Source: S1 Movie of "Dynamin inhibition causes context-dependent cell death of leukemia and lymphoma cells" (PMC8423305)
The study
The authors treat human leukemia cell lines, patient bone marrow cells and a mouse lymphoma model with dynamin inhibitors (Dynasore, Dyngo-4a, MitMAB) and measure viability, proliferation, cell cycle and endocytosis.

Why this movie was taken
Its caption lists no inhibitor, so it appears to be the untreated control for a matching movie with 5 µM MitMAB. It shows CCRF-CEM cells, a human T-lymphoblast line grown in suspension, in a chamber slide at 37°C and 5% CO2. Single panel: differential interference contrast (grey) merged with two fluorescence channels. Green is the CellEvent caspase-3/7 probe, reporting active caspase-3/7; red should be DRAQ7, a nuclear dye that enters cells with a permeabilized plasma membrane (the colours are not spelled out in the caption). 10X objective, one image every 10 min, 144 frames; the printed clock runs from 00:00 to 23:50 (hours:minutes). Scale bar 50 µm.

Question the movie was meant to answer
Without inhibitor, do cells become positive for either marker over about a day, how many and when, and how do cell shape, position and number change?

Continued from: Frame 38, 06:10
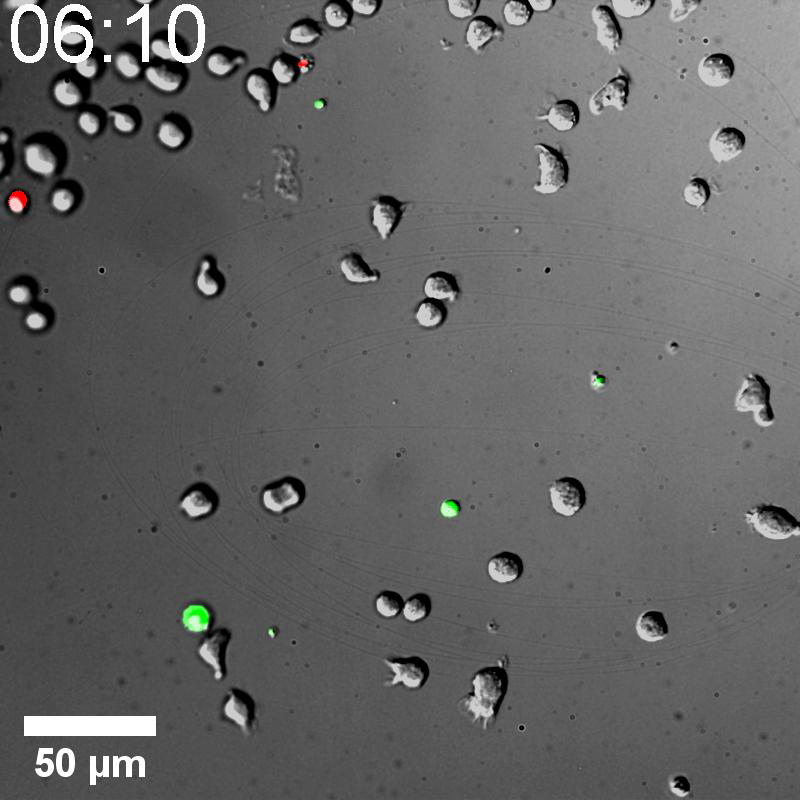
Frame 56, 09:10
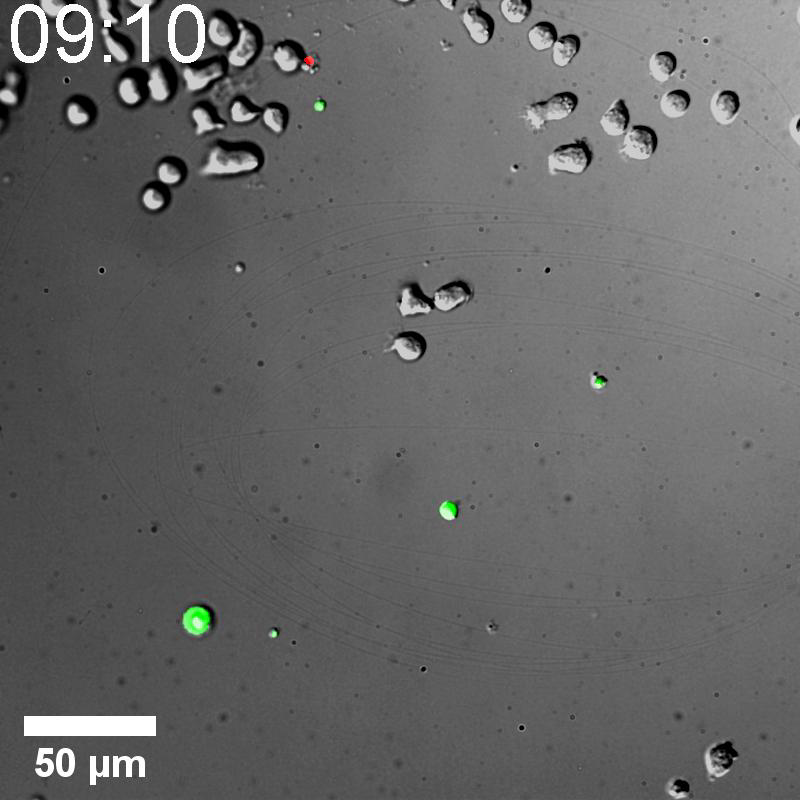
A division completes here, yet the field thins because living lymphoblasts leave faster than others arrive. The waisted cell of 06:10 has become two equal round cells by 06:20, so cytokinesis is caught before and after cleavage. Its daughters drift together, round and touching, until at least 07:50. The pair born at 05:50 instead becomes irregular, brushes the older caspase-positive cell at 06:30 and has parted by about 06:50, so the time to separation varies.

By 09:10 nearly all living cells have cleared the lower half of the field, yet no full-sized cell visibly gains caspase-3/7 or DRAQ7 signal. The thinning is redistribution rather than death, and local cell number cannot measure growth here.

Another pair of round cells travels about 150 µm between 07:40 and 09:10, alongside bent, elongated neighbours. Shared drift probably supplies most of that movement, while actomyosin reshapes the individual cells.

The two caspase-positive cells hold their places even when living cells touch them and move on, as do several small remains; debris or membrane stickiness may hold them. Both still exclude DRAQ7, about 8.5 and 4.5 hours after first detection, so membrane failure can lag caspase activation by many hours.

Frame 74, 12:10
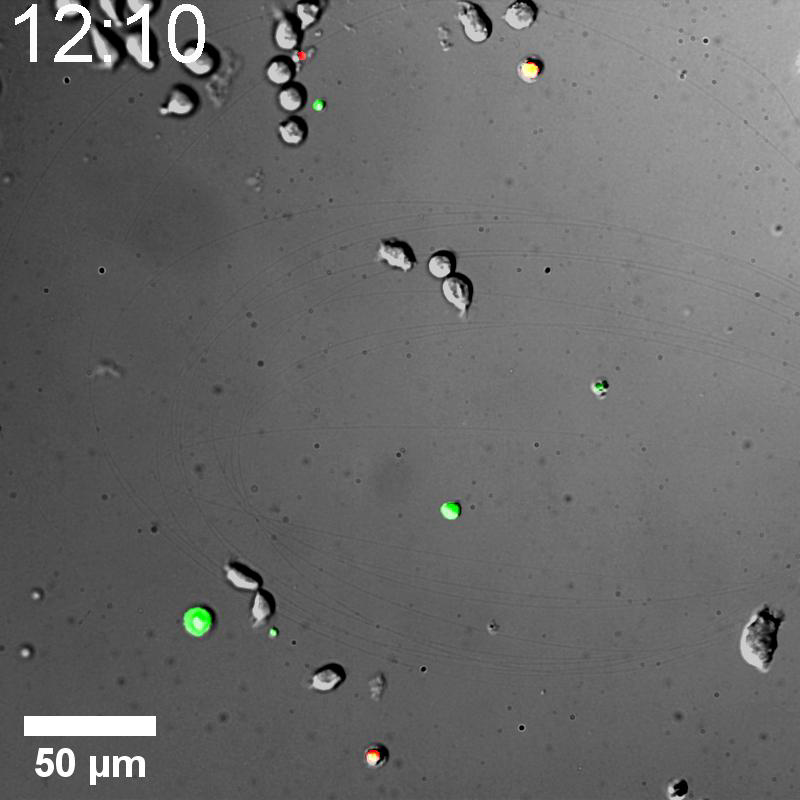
Death still reaches this field mostly as imported corpses. A cell positive for both caspase-3/7 and DRAQ7 is already double-labelled when first seen near the lower edge at 10:00. It then travels about 240 µm between 10:10 and 12:10, steadily near 2 µm/min, which suits passive drift of a loose body. A DRAQ7-positive corpse also crosses the lower corner between 09:50 and 10:30, and another double-positive cell, out of view at 12:00, has entered at that edge by 12:10, probably already marked.

The two older caspase-positive cells stay put and still exclude DRAQ7, about 11.5 and 7.5 hours after first detection. Corpse adhesion clearly varies.

A probable living pair stays near mid-field throughout, repeatedly bending and rounding while linked at times by a narrow neck. It probably resists the drift by adhering to the surface. The neck could be an intercellular bridge after division or simple cell contact, and I saw no furrow.

Local thinning continues, but polarized living cells are also re-entering the lower half, so its clearance was temporary.

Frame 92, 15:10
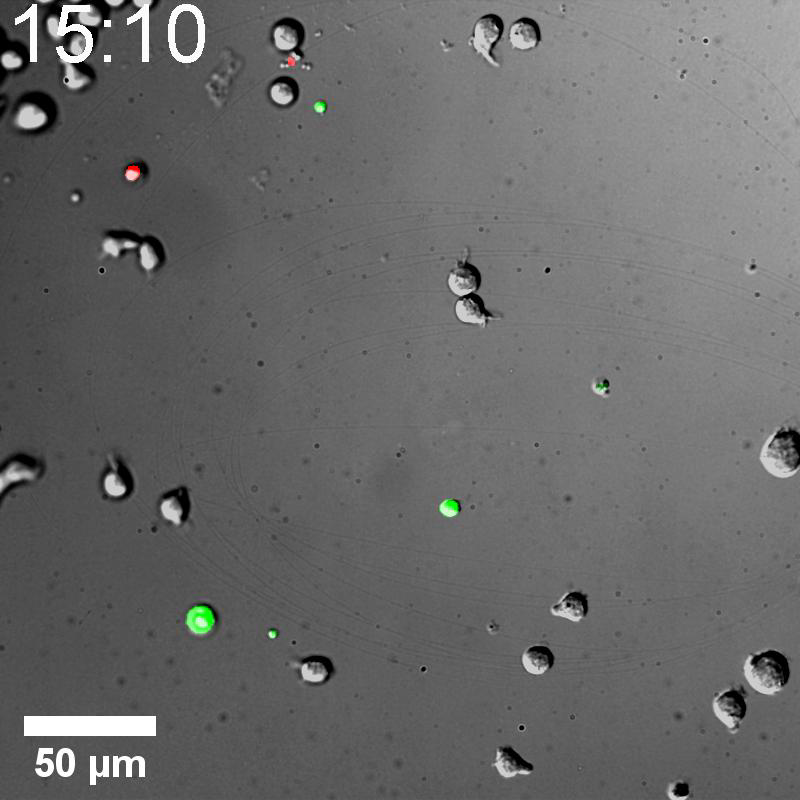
The late-apoptotic corpse from the lower edge drifts about 240 µm to the upper part of the field with a roughly steady DRAQ7 signal, so its membrane stays failed. Its caspase signal strengthens as it nears mid-field, peaks at about 13:00 to 13:30, and fades by 14:20 as it moves outward. Earlier corpses on other paths show the same dependence on place, so uneven detection explains this better than leakage of cleaved probe. A small fragment with caspase signal from 12:50 likewise loses it by 14:20 without gaining DRAQ7 as it nears the margin.

An unmarked pair follows that route, repeatedly bending and joined at times by a narrow neck. The mid-field pair also stays together. Contacts lasting hours fit cell adhesion or slow abscission; I see no furrow.

No full-sized lymphoblast visibly gains either marker. The two stationary caspase-positive cells still exclude DRAQ7 after about 14.5 and 10.5 hours. Unmarked cells, several polarized, repopulate the lower field, apparently by entering rather than dividing.

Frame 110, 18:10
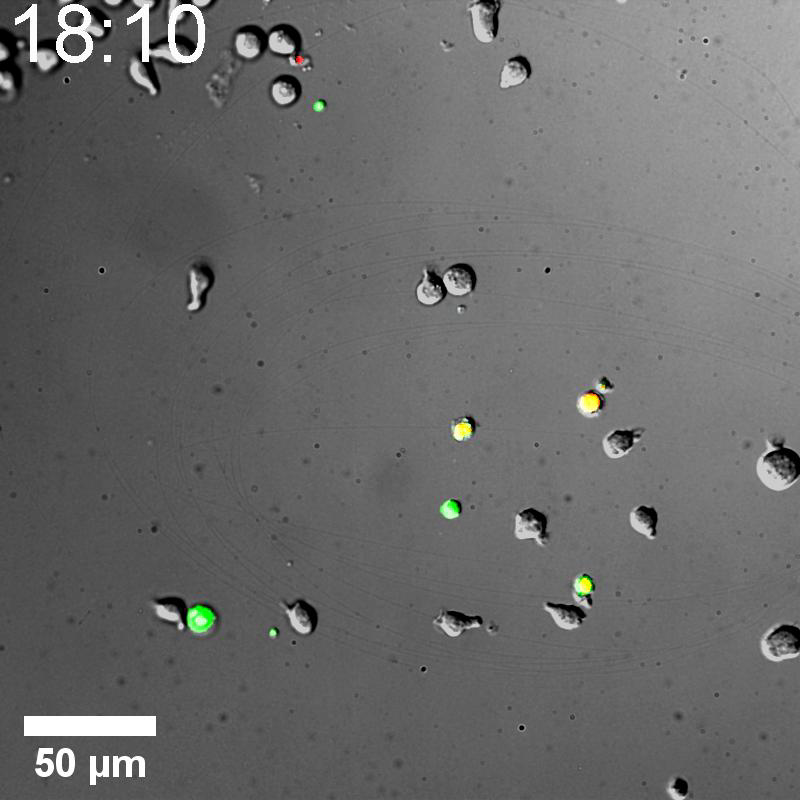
Death is more conspicuous here because dying cells arrive as a group, and one loses its membrane in view. From 16:50 two DRAQ7-positive cells and a caspase-positive cell without DRAQ7 enter at the lower edge. The third stays nearly still from 17:20 to 17:50, while DRAQ7 appears in it as a small core at 17:40 and grows through 18:10. Its membrane thus failed within an hour of its first being seen as caspase-positive; its caspase activation was missed. Because it was not moving, a change of place does not explain the new signal.

The first two drift inward at roughly 2 µm/min and shift from mainly DRAQ7 to mixed signal, as earlier corpses did on approaching the field centre, so this is probably better caspase detection there rather than new activity.

The small fragment anchored since the start, caspase-positive for over 14 hours, shows recurrent DRAQ7 signal from about 15:20. It is fixed in place, so its membrane has probably become leaky at last.

The two stationary caspase-positive cells still exclude DRAQ7 after about 17.5 and 13.5 hours, so membrane failure is highly variable. Unmarked, often polarized cells also enter. A third cell touches the mid-field pair at 17:10 and is gone by 17:40; I see no division.

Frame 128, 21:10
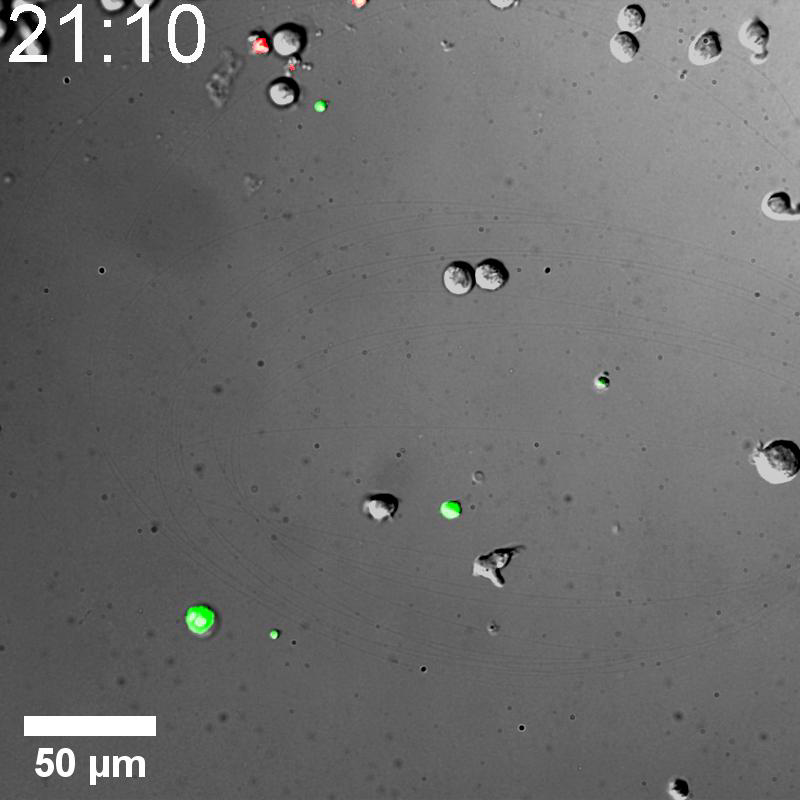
The culture divides again while its known corpses pass through. A round, rough-surfaced cell can be followed along the drift from 19:40 to 20:00; at 20:10 it is two equal halves facing each other across a straight cleft. The halves continue as a touching pair, two small round cells by 21:10. This fits late cytokinesis with cortical blebbing, then rounding daughters, the cleavage itself taking less than about 10 minutes.

The three dead cells travel to the upper margin with steady DRAQ7 signal while their caspase signal weakens, as it does for other corpses away from the field centre. The newest, no longer just a DRAQ7 core, confirms membrane failure. The anchored fragment still shows both signals, flickering from frame to frame, as expected for a tiny leaky remnant near the focus limit.

No unmarked lymphoblast visibly gains either marker. The two stationary caspase-positive cells still exclude DRAQ7 after about 20.5 and 16.5 hours. In the mid-field pair, one cell stays put while its partner apparently crawls around it, favouring adhesion over a fixed bridge, although a passing cell could have replaced the partner.

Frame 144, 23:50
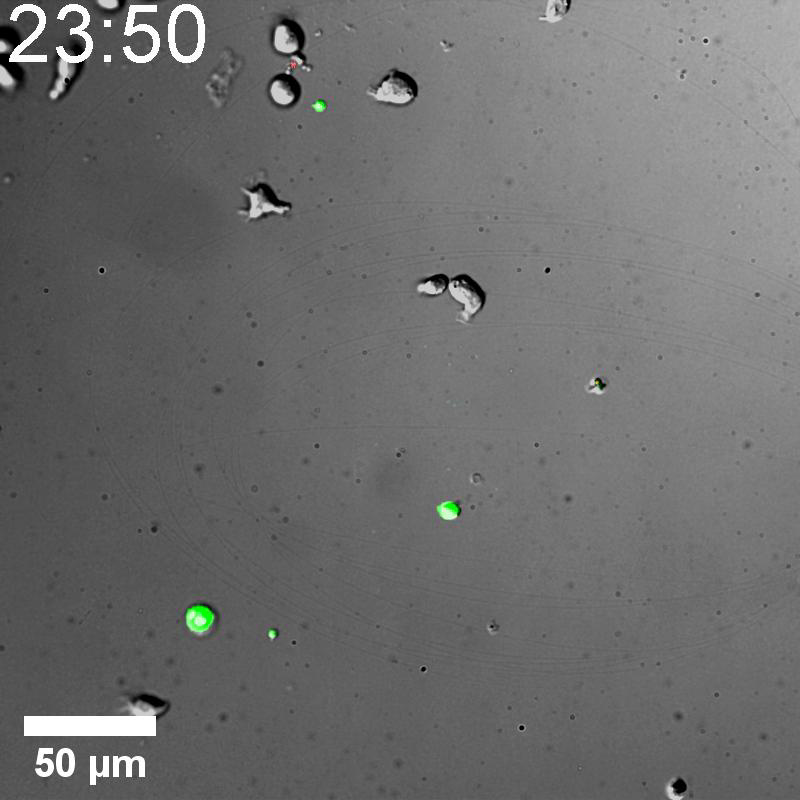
One of the two large round cells in the mid-field pair divides. Both are still large and round at 21:30; at 21:40 one is replaced by two smaller, similar-sized cells, still touching the other. Their diameters, about four-fifths of the original, fit halved volume; the furrow is missed between frames, and a cell swap is less likely. The daughters round up, then lose their roundness by 22:30, probably as interphase actomyosin polarity returns. By 22:40 one has let go and moves off as a small elongated cell, while its sister stays on the neighbour, so separation took about an hour.

No unmarked lymphoblast visibly gains either marker, and the remaining large corpse leaves just after 22:00. The two stationary caspase-positive cells still exclude DRAQ7 after about 23 and 19 hours. The anchored fragment keeps DRAQ7 signal while its caspase signal falls to about half its earlier level, as expected if a leaky remnant is slowly losing cleaved probe; the intact caspase-positive cells do not dim.

Untreated cells thus stay motile, divide and rarely die in view. The drop from 60–70 cells to about a dozen reflects mainly transport, so neither growth nor death rates can be read from this field.

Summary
CCRF-CEM lymphoblasts survive here without firm attachment: actomyosin keeps them bending, ruffling and polarizing, and they divide. Five divisions can be followed: at 05:40–05:50, 06:00–06:10, 06:10–06:20, 20:00–20:10 and 21:30–21:40. The first and third show a waisted mother before cleavage. Daughters stay touching for about an hour to at least 90 minutes. Dying cells show caspase-3/7 activity first and admit DRAQ7 later. At 00:00, two of roughly 60–70 cells show caspase signal, and later full-sized dying cells arrive already marked, including the one at 04:40. A fixed fragment gains caspase signal at 00:50–01:00 and DRAQ7 from about 15:20; a beaded cluster gains them at 01:50 and 02:50. One whole cell admits DRAQ7 in view from 17:40, 50 minutes after it enters. Drift near 2 µm/min carries many loose corpses and living cells, with crawling and uneven adhesion added. The lower field nearly empties by 09:10, is partly refilled, and about a dozen unmarked cells remain at 23:50. Two anchored caspase-positive cells exclude DRAQ7 to the end.

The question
The movie answers partly. A few cells do carry the death markers without inhibitor: two with caspase signal at 00:00, then only a handful of marked cells or fragments at any time. No full-sized lymphoblast is seen to switch on caspase-3/7; only remnants gain the signal in view. Membrane failure in a whole cell is seen once, at 17:40–18:10. Shape is answered clearly: unmarked cells alternate between round, tailed and spread forms, and round up before dividing. Positions change through drift plus crawling. Number falls about five-fold despite divisions, mainly by export, so this single field gives neither death nor growth rate, and corpses that leave hide cumulative death.

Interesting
1. The lag from caspase signal to DRAQ7 entry varies widely: about one hour in the beaded remains and at least 50 minutes in one whole cell, about 14 hours in an anchored fragment, and more than 23 and 19 hours in two anchored cells. Apoptosis may stall before membrane rupture, or retained signal may outlast caspase activity. I am confident of the persistence, not the cause. Test with annexin V, a second permeability dye and terminal detergent.

2. Living pairs occupy nearly the same mid-field site at 03:10, 12:10 and 23:50 while neighbours drift away, and a cell divides there at 21:30–21:40. The surface may be locally sticky, or cell contact may strengthen anchoring. I am confident the site stays occupied, but not that the cells are the same throughout. Test by lineage labelling, controlled flow and adhesion-blocking antibodies.

3. Drifting corpses gain caspase signal toward the field centre and lose it toward the margins while DRAQ7 stays steady; corpses in the matching MitMAB movie show a similar gradient. Uneven illumination or focus is the likely cause, so a DRAQ7-only corpse near a margin is not evidence of necrosis. I am confident of the pattern, less of its optical cause. Test with flat-field calibration and z-stacks of fixed, dual-labelled corpses.

